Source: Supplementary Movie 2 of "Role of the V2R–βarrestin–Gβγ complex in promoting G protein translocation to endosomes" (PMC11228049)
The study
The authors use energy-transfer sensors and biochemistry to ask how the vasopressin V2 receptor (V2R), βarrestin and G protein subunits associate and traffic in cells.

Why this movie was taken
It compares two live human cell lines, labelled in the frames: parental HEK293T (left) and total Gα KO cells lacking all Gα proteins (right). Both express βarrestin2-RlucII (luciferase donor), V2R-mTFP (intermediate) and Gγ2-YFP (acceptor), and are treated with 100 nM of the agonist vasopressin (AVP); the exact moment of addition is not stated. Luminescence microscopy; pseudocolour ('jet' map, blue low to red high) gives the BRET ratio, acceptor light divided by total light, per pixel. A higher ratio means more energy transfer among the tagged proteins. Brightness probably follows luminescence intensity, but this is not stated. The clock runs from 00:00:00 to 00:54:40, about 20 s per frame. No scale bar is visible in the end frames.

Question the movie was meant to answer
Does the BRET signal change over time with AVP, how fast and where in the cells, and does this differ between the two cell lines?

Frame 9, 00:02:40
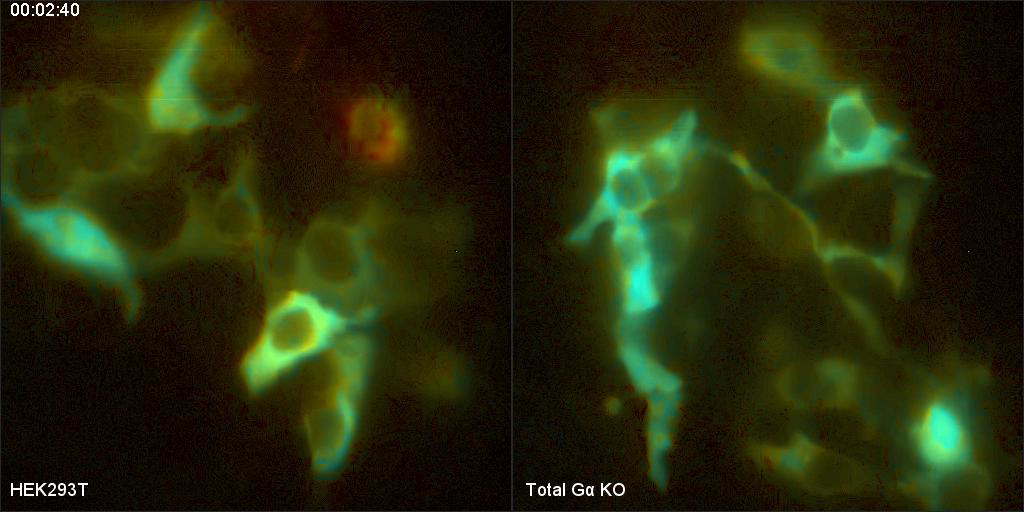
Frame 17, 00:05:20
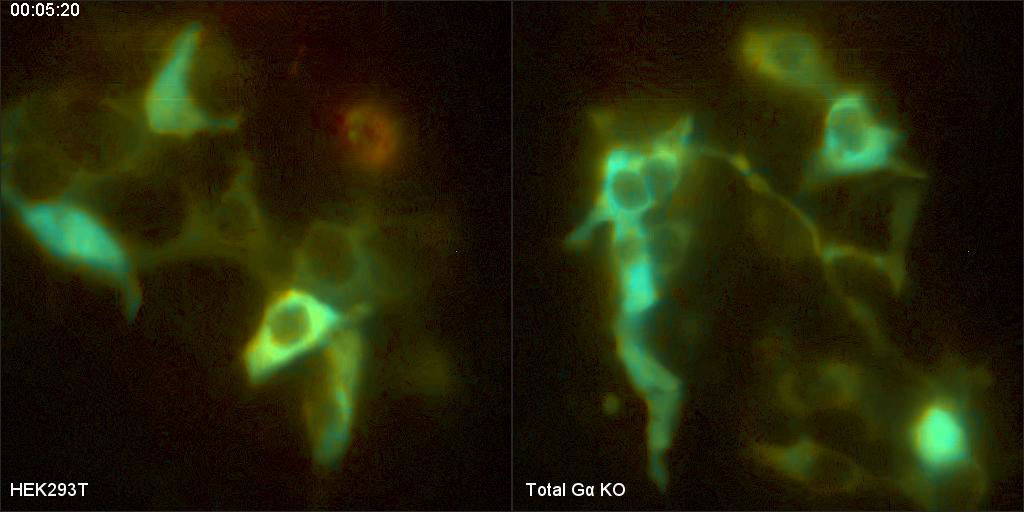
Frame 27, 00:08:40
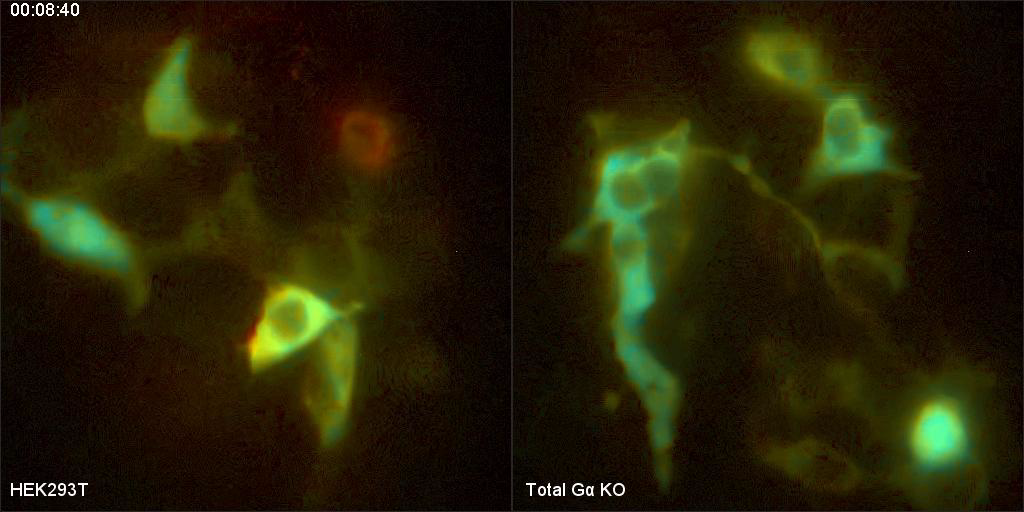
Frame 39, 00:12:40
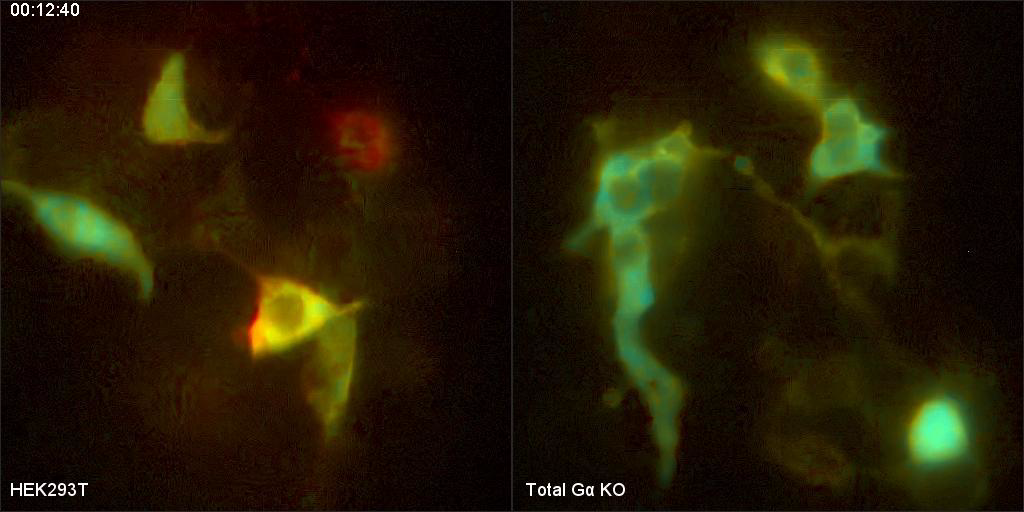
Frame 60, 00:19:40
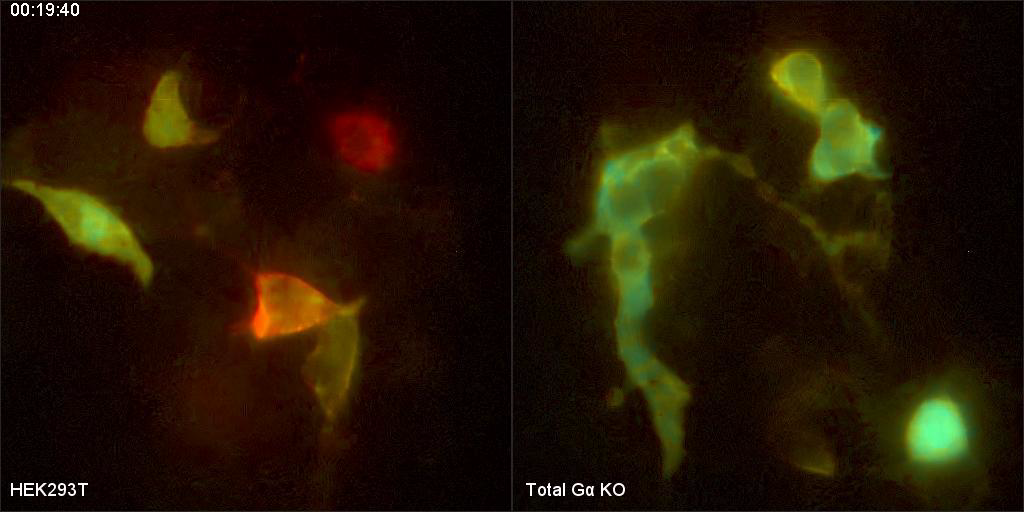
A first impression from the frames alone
Only the parental cells show a near-synchronous ratio burst, which may depend on Gα acting or on Gα placing Gβγ at the membrane. Seen: the parental cells turn upward together from about 00:06:00 and slow by about 00:17:00, while the followed Gα-null cells only drift. Known: V2R couples to Gs, and Gα subunits help bring Gβγ to the plasma membrane. Inference: the missing burst could mean that the βarrestin2-V2R-Gγ2 assembly needs Gα. It could also mean that Gγ2-YFP sits on internal membranes in Gα-null cells, so βarrestin2 reaches the receptor but finds no acceptor nearby. The movie cannot separate these two readings.

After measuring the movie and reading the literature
Cells lacking Gα assemble the receptor complex slowly
After vasopressin, five of five followed normal cells show a steep rise in an energy-transfer signal that five of five followed regions of cells without Gα proteins lack or show only weakly, a difference the source paper already reports as slower and smaller complex formation.

What cannot be answered comes first. The movie has one field per cell line, no vehicle field and no image of Gγ2-YFP alone, so cause is untested in it.

What is seen is a difference in speed. In 5 of 5 followed parental cells the energy-transfer ratio rises steeply; the steepest 11 minutes, found without a preset window, runs at 10.3-18.4e-3 map units per minute and centres on 9.7-11.7 min. In 5 of 5 Gα-null regions the steepest 11 minutes reaches only 4.3-7.8e-3. Burst-minus-late slope separates the lines completely under four settings, four box shifts and background subtraction.

The wording 'only drift' does not survive. Three of five Gα-null regions have a weak early rise, steepest at 7-8 min. Their half-times, 11.7-12.7 min, match the parental ones, and the column rises as far as parental cells. One parental cell was rising before 6 min, and subtracting the pre-6-min slope fails to separate the lines in two of four settings. Background subtraction narrows the gap to 11.9 against 9.2e-3. The narrower claim is a smaller, less steep response in these regions, not an absent one.

General drift is real but too slow to make the parental burst. Donor-only cells in Movie 1 creep at 2.2e-3 per minute, while the three-sensor panel reaches 16.0e-3; the two movies may use different colour scales.

The source paper already reports this: half-times of 16.7 s and 288.8 s, with vehicle curves and this movie cited. Reviewers raised the lower knockout signal, and the authors answered that a functional heterotrimer delivers Gβγ more efficiently.

On mechanism, the paper goes further than the movie. Re-adding Gαs or Gαq raises the signal in Gα-null cells, while Gαi1 or Gα12 lowers it. If placing Gβγ at the membrane were enough, Gαi1 should have helped (inference), but excess Gα may scavenge Gβγ. Misplaced Gα does misplace Gβγ. βarrestin2-V2R transfer is itself lower in the knockout, by eye and across panels, so missing GRK2/3 recruitment by free Gβγ may also contribute.

I commit to loss of productive Gα activation as the main cause at about 50%, with placement and arrestin recruitment as likely contributors. The finding is sound in outline and ordinary in novelty. Imaging Gγ2-YFP before AVP, with βarrestin2-V2R kinetics in both lines, would settle the rest.

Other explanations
1. Gγ2-YFP is misplaced without Gα: about 0.2 as main cause, 0.5 as contributor. For: Gα and Gβγ do not traffic properly alone and mislocalised Gα mislocalises Gβγ; lower KO D+A baseline. Against: Gαi1 does not rescue; complex still forms. Needed test, not possible here: Gγ2-YFP image before AVP in both lines.
2. Slower βarrestin2 recruitment through missing free Gβγ and GRK2/3: about 0.15 main, 0.5 contributor. For: free Gβγ needed for GRK2/3; lower KO D+I. Against: V2R is listed as GRK2/3/5/6-regulated; arrestin recruitment survives without active G proteins for DP2, GPR17 and FFA2. Needed test, not possible here: D+I kinetics in both lines.
3. Expression, focus or cell-state difference between two fields: about 0.1. For: most KO regions start bluer; compact cell is rounded and flat. Against: plate repeat, n = 3 with vehicle.
4. Substrate or display drift: below 0.05 for the burst. Movie 1 donor-only cells creep 2.2e-3/min, at most 3.9e-3 over a five-minute window; this can explain part of the late rise in both lines but not the 10-18e-3 parental step. Denoising and gamma make values approximate.
5. Different AVP arrival time: below 0.1. Addition time is not stated. The parental rise lasts about 10 min in the dish against a 16.7 s plate half-time, so delivery or mixing may shape the movie curve (inference); it would shift, not flatten, the KO curve.

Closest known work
NEAREST: PMC11228049, the source (opened): same cells, sensors, movie and conclusion. What is left as new is only the per-cell timing and the untested placement alternative.
PMC12804145 (opened in passages): mislocalised Gα mislocalises Gβγ; no V2R-arrestin complex.
PMC11220067 (opened in passages): free Gβγ needed for GRK2/3-driven βarrestin2 recruitment; mainly other receptors.
PMC5780443 (opened in passages): arrestin recruitment at zero functional G for DP2, GPR17, FFA2; V2R recruitment not shown in passages read.
PMC8789823 (opened in passages): Gq activity switches GRK use at AT1R; different receptor.
PMC8795447 (opened in passages): V2R-arrestin recruitment falls without GRKs; no Gα knockout in passages read.
PMC10586804 (opened in passages): V2R-arrestin-Gs/Gq megaplexes; different readout.

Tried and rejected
Duplicate frames: none. Four threshold/averaging settings, four box shifts, local background subtraction and a search without preset window: all keep the lines apart on burst slope. Burst minus pre-6-min slope: fails to separate in two of four settings. Half-time of rise: does not separate 3 of 5 Gα-null regions. Exponential fits often hit the 12-min limit and were dropped. Figure-to-frame matching was by eye only because figure files were not available to scripts. Boxes are fixed; 'column' and 'lobed' pool several cells. Correction to my earlier draft: the burst-minus-late slopes do not overlap in any of the four settings.

